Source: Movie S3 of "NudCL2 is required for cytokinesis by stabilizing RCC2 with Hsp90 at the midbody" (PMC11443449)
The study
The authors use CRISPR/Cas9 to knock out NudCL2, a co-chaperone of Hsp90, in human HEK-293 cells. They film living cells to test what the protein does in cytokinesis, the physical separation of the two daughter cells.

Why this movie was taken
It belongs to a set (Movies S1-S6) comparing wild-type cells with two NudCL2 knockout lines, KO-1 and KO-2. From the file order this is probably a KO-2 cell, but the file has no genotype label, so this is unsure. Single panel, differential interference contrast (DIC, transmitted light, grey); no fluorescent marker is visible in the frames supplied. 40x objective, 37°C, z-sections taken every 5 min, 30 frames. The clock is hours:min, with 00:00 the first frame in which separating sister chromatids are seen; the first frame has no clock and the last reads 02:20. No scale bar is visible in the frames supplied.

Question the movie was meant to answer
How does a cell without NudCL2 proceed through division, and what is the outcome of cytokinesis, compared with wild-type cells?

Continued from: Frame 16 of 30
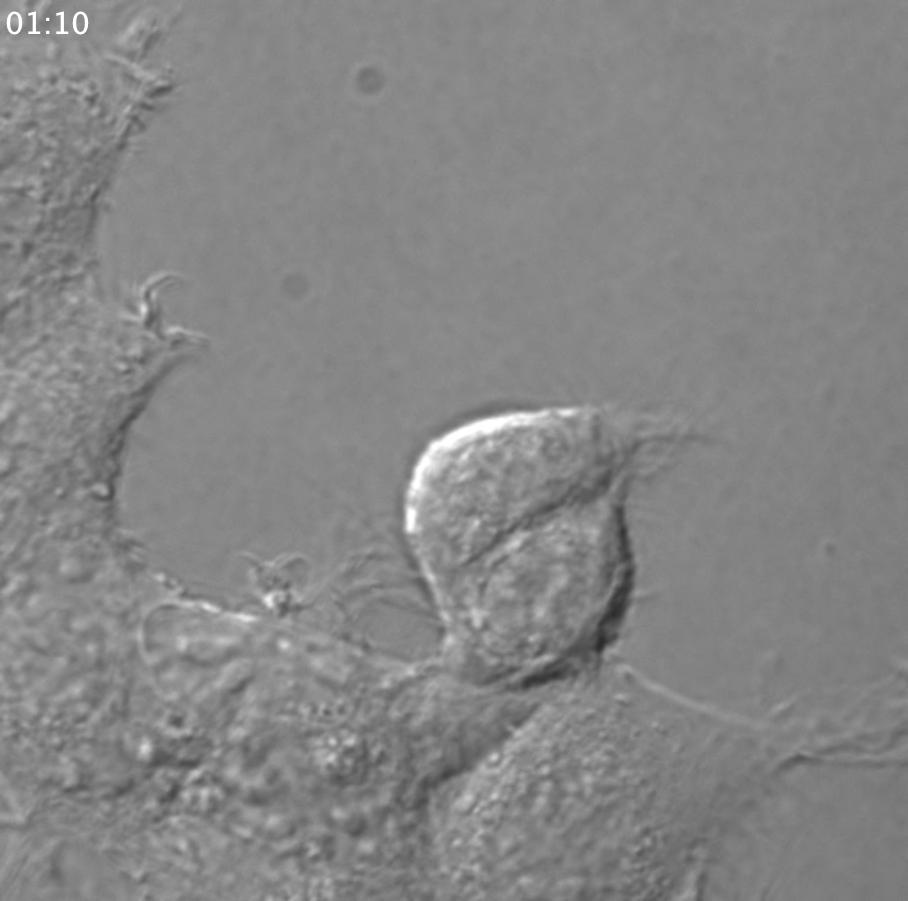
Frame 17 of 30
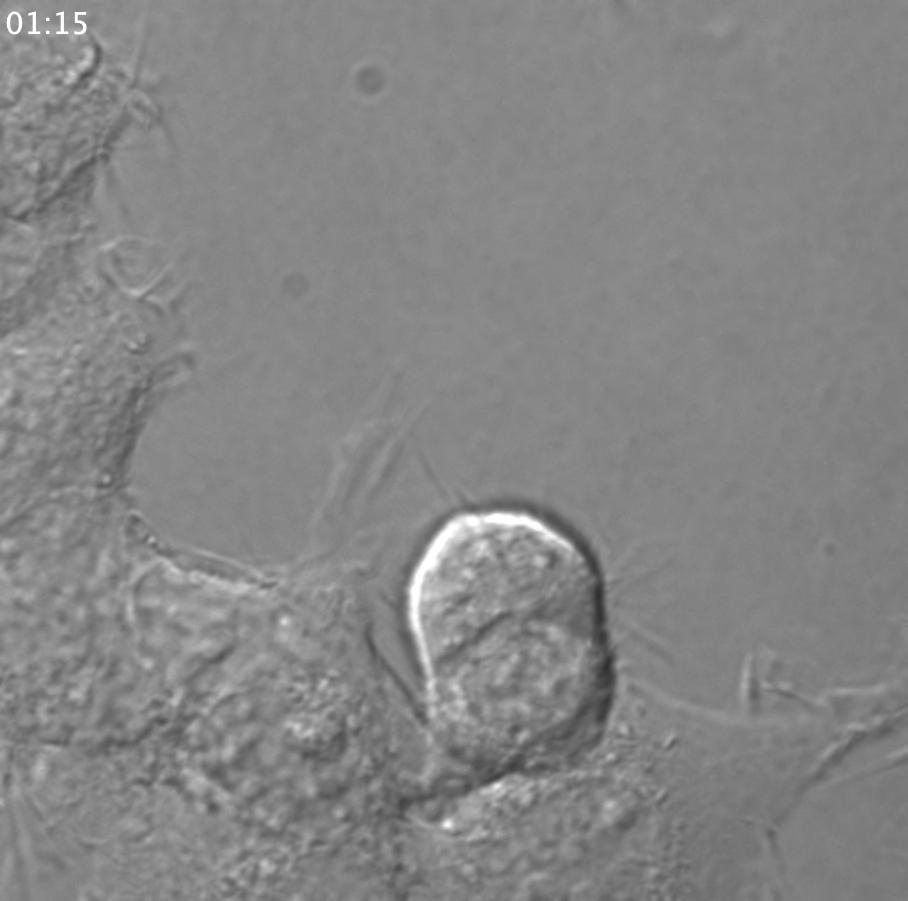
The pair has contracted into one compact dome and been drawn abruptly to its neighbours, about 0.4 of a mother-cell diameter in five minutes, and its outer clefts have disappeared. At 01:10 the first daughter still carried a spiky protrusion above a notch on the free side; by 01:15 both are gone, leaving a smooth flank with fine radiating fibres, probably retraction fibres. Actomyosin tension overcoming weak adhesions on the free side would explain this, with contacts at the base holding the pair to the neighbours. The neighbour alongside has crept forward at the same time, so contact grows from both sides.

A single smooth outline is what furrow regression predicts, but a short slit persists inside. It no longer reaches the free side and now runs close to the flank facing the neighbour, exactly where the boundary was missing at 01:10. A retreating furrow would not re-form there, whereas two tightly pressed, overlapping daughters could show different parts of one boundary as they roll.

The second daughter's probable nucleus remains faintly visible, but no clear second nucleus appears beyond the slit. Fusion and apposition both remain possible.

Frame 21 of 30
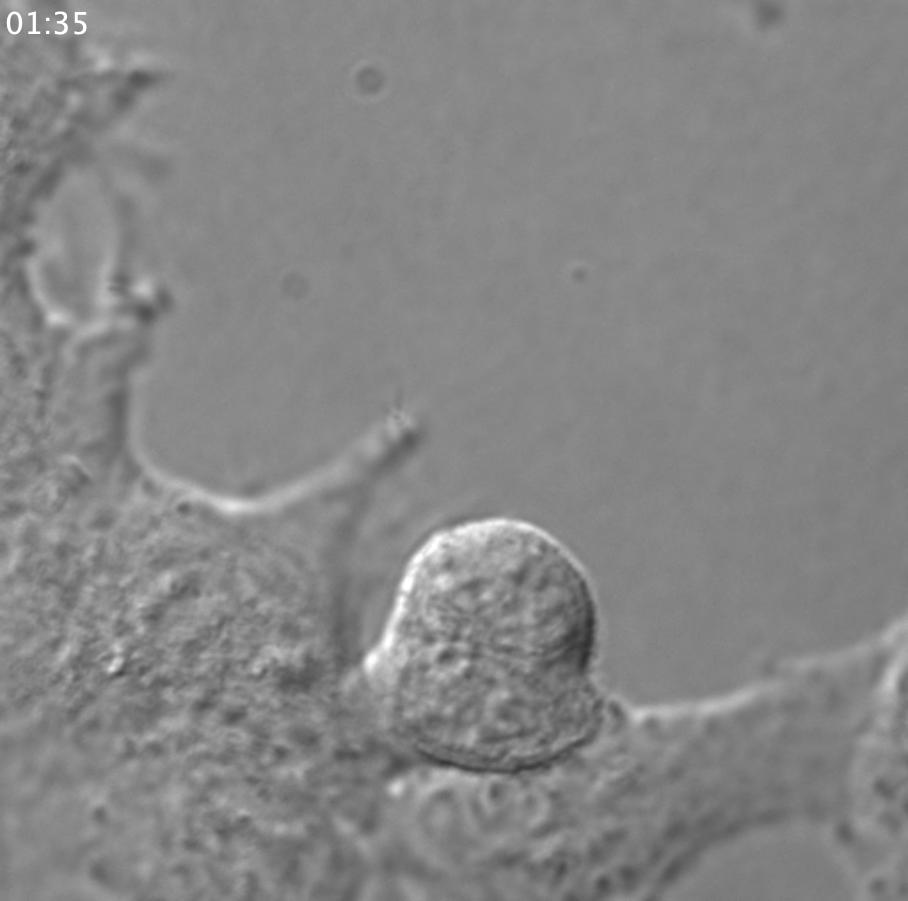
The daughters still look like two bodies, and they are being enclosed by neighbours that are themselves advancing. Between 01:15 and 01:35 granules inside the neighbour alongside move forward by about 0.3 of a mother-cell diameter, and its thin edge climbs past the second daughter, whereas the pair itself shifts little. Crawling and new cell–cell adhesion by the neighbours would explain this. At 01:20 the second daughter shows a clear oval nucleus with probable nucleoli, and by 01:30 it has flattened into a broad base among the neighbours, probably through growing adhesion, while its sister sits beside it as a dome. The sister's spiky ruffle at 01:25 is gone five minutes later, so its protrusions remain short-lived.

At 01:25 and 01:30 a continuous boundary spans almost the full width of the pair. This makes the regression considered at 01:10 unlikely; overlap explains that gap better. By 01:35 only faint lines cross the pair, but the neighbours' edges have blurred too, so the focal plane has moved and the loss cannot be read as fusion. Shoulders remain where the daughters meet. A narrow bridge or small opening could still be hidden, leaving abscission unproven.

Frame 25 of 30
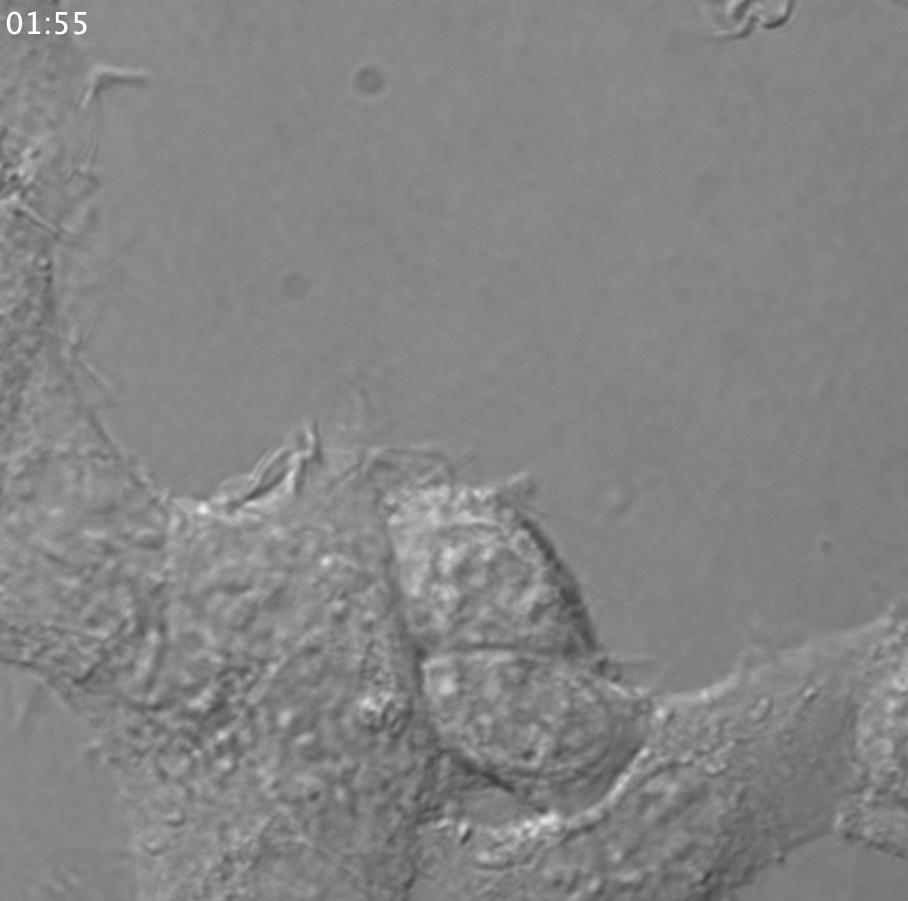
Both daughters now look like interphase cells and are spreading side by side. From 01:45 each contains an oval nuclear outline with nucleolus-like bodies, so two nuclei of similar size have probably re-formed, consistent with the even segregation seen earlier. The lower focal plane helps reveal them. The first daughter stays a smooth dome until 01:45, then by 01:50 raises a ruffled, spiky free edge, and by 01:55 it has flattened into a wedge along a neighbour. Renewed integrin adhesion and Rac-driven actin would explain this. The second daughter's basal edge has parted from another neighbour, opening a gap, so local contacts are still being remodelled.

At 01:50 the boundary between the nuclei fades toward one neighbour, and the cytoplasm there looks continuous, but by 01:55 a straight line again spans nearly the full width. That favours two apposed cells over a binucleate one. Still, the nuclei sit close together, and a persistent bridge or partial opening in another plane remains possible, so abscission is unproven.

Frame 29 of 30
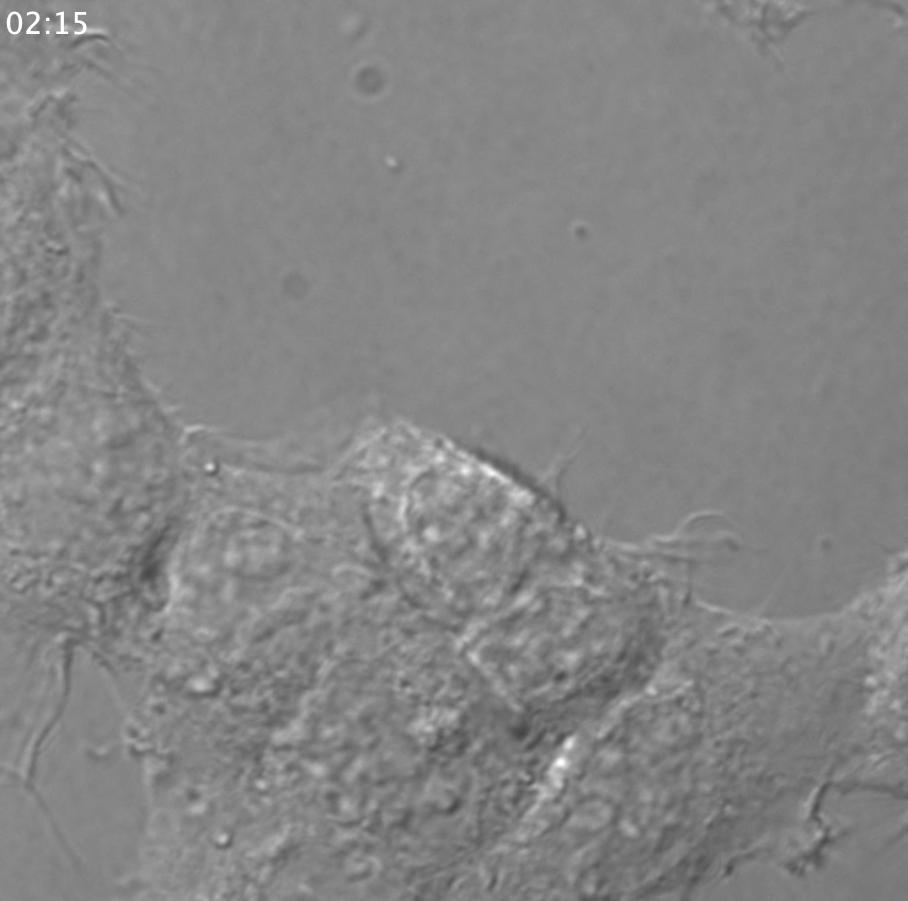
The daughters are settling into the cell sheet as one low, continuous unit, and whether they are still two cells is in doubt again. The straight boundary that spanned the pair at 01:55 gives way by 02:00 to curved outlines hugging the second nucleus, and by 02:05 the cytoplasm on the neighbour side looks continuous from one daughter to the other. A complete line does not clearly return through 02:15. At 02:10 two oval, probable nuclei lie almost touching, and the lines between them could be their envelopes or tightly pressed plasma membranes. Late regression around an uncut bridge would leave such a binucleate cell. The surrounding cells stay equally sharp from 01:55 to 02:15, so a large focal jump does not account for the loss as it did at 01:35. Sloping overlap or a small focal change could still hide the membrane, and an angular corner remains where the two bodies meet beside the neighbour at 02:15.

The gap beside the second daughter narrows by 02:05 and is largely closed by 02:10, probably through basal spreading and renewed cell–cell adhesion. A spiky ruffle appears near the junction at 02:10, then thins to fibres. Abscission remains unproven.

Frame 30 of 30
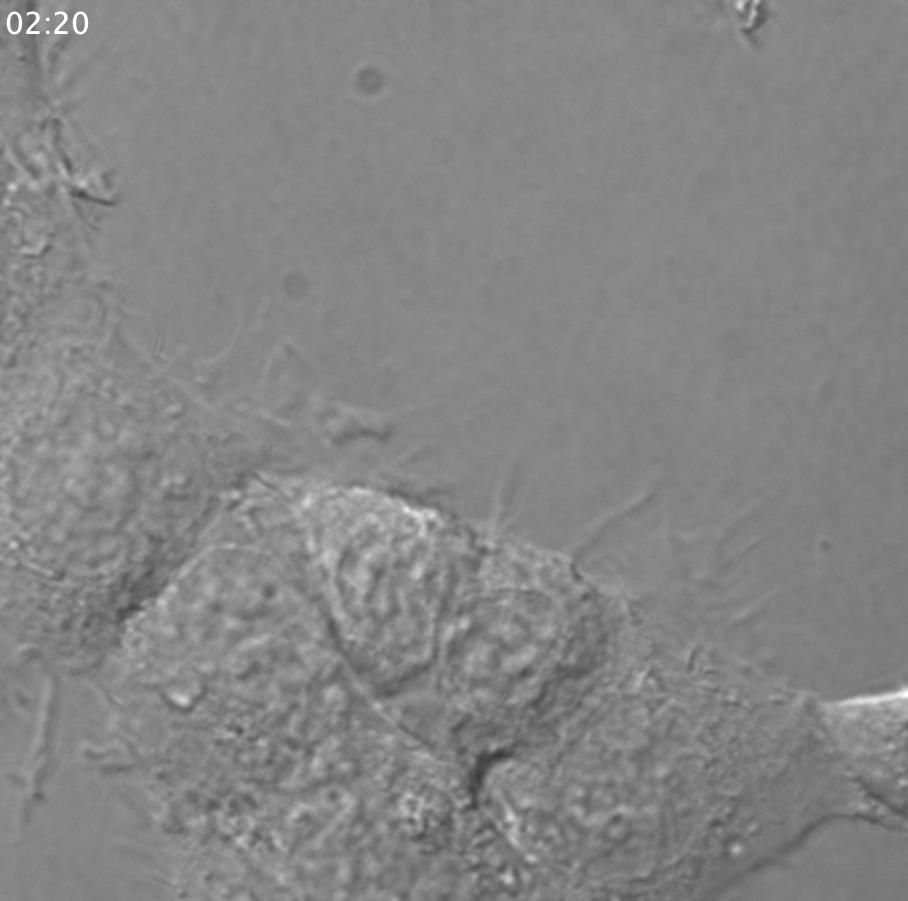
The pair now looks most like a single binucleate cell, so failed cytokinesis by late furrow regression is the better-supported outcome. At 02:20 two oval nuclei of similar size, each with nucleolus-like bodies, lie side by side within one outline. The lines between them mostly follow the nuclear margins, and I see no clear membrane crossing the smooth cytoplasm they appear to share. The corner facing the neighbour at 02:15 has given way to one continuous cell border passing both nuclei. The surrounding cells are about as sharp as before, so this is not a gross focal change, although flattening of the pair probably helps reveal it and the interval need not be when fusion occurred.

If so, the ring closed but the bridge was probably never cut and later reopened. Late cutting alone would not be abnormal: in Movie S1, probably wild type, a thin bridge with a midbody-like dot is still uncut at 02:20, yet it holds. The weak point here is therefore probably the stability of the bridge, for example its membrane anchorage at the midbody, rather than furrowing or segregation. An obliquely overlapping membrane remains possible. Movie S2, probably the other knockout line, also ends with two nuclei in one outline, which favours an effect of NudCL2 loss, but the genotype here is unlabelled.

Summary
Cytokinesis needs a closed furrow, then a midbody bridge that stays anchored until ESCRT-III cuts it. This HEK-293 cell completed the early steps promptly. It was rounded with a probable metaphase plate before the clock began. Chromatids separated at 00:00, the equator indented by 00:05, and by 00:10 a narrow neck joined two similar daughters, presumably through RhoA–myosin II contraction. Polar blebs settled by 00:20.

The daughters then drew together instead of apart, their centres going from about 0.85 of a mother-cell diameter apart at 00:15 to about half at 01:00. From 00:30 their protrusions repeatedly formed and collapsed, and from about 01:10 the pair and its neighbours closed on each other. A boundary was sharp at 00:50, partly hidden at 01:10, spanned most of the pair at 01:25–01:30, and was last nearly complete at 01:55. Two probable nuclei were visible from 01:45. By 02:20 they lay side by side within one flattened outline, without a clear membrane between them. The likeliest explanation is that an uncut bridge reopened and the furrow regressed, probably after 01:55, leaving a binucleate cell.

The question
The movie answers this in large part. The cell segregated its chromatids apparently evenly and furrowed as fast as the probable wild-type cell of Movie S1 (00:00–00:10), but probably failed to finish cytokinesis, ending binucleate (02:20, supported by 02:10). In Movie S1 the daughters spread apart on a thin bridge, still uncut at 02:20 with a midbody-like dot. Failure here is therefore better placed in bridge stability than in furrowing or simply late cutting. Movie S2, probably the other knockout line, furrowed normally and also ended with two nuclei in one outline, and the paper's supplement states that deleting NudCL2 leads to cytokinesis failure. Limits remain: the bridge was hidden from about 00:25; without a membrane marker a thin, sloping partition cannot be excluded, although no large focal jump explains the loss after 01:55; and the genotypes are inferred from file order and outcome.

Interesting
First, protrusions were short-lived for over an hour (collapsing by 00:40, 01:15 and 01:30) before spreading lasted. In A549 cells, NudCL2 depletion lowers myosin-9, reduces focal adhesions and makes lamellipodia less persistent (PMC7360774), and in other cells inhibiting myosin II causes late bridge regression (PMC9730121). Weak adhesion and low myosin might thus link poor spreading to an unstable bridge. This is a guess: in Movie S4, probably wild type, one daughter also stays rounded beyond 01:20, yet the bridge holds at 02:35. Filming paxillin, myosin-9 and F-actin, with myosin-9 rescue, would test it.

Second, the isolated mitotic cell ended inside the neighbouring sheet, and both sides moved: the pair jumped about 0.4 diameters toward the neighbours at 01:10–01:15, and granules in the neighbour alongside advanced about half a diameter from 01:00 to 01:35. Crowding is probably not necessary for failure, since the Movie S2 cell appears to fail while mostly free of neighbours, but it could contribute. Comparing isolated and crowded cells, or blocking cadherin, would test it.

Third, the two nuclei did not clearly converge. Their centres were about half a diameter apart both when first resolved together (01:45) and at 02:20, with only a slight excursion between, so no pull by microtubules and dynein in a shared cytoplasm need be invoked. Loss of LIS1, another NudCL2 client, also makes fibroblasts binucleate, but with misplaced, oscillating furrows (PMC7112955). The single, symmetric furrow here argues against that route in this cell. Membrane and midbody markers, with LIS1 or myosin-9 restored, would separate the two.

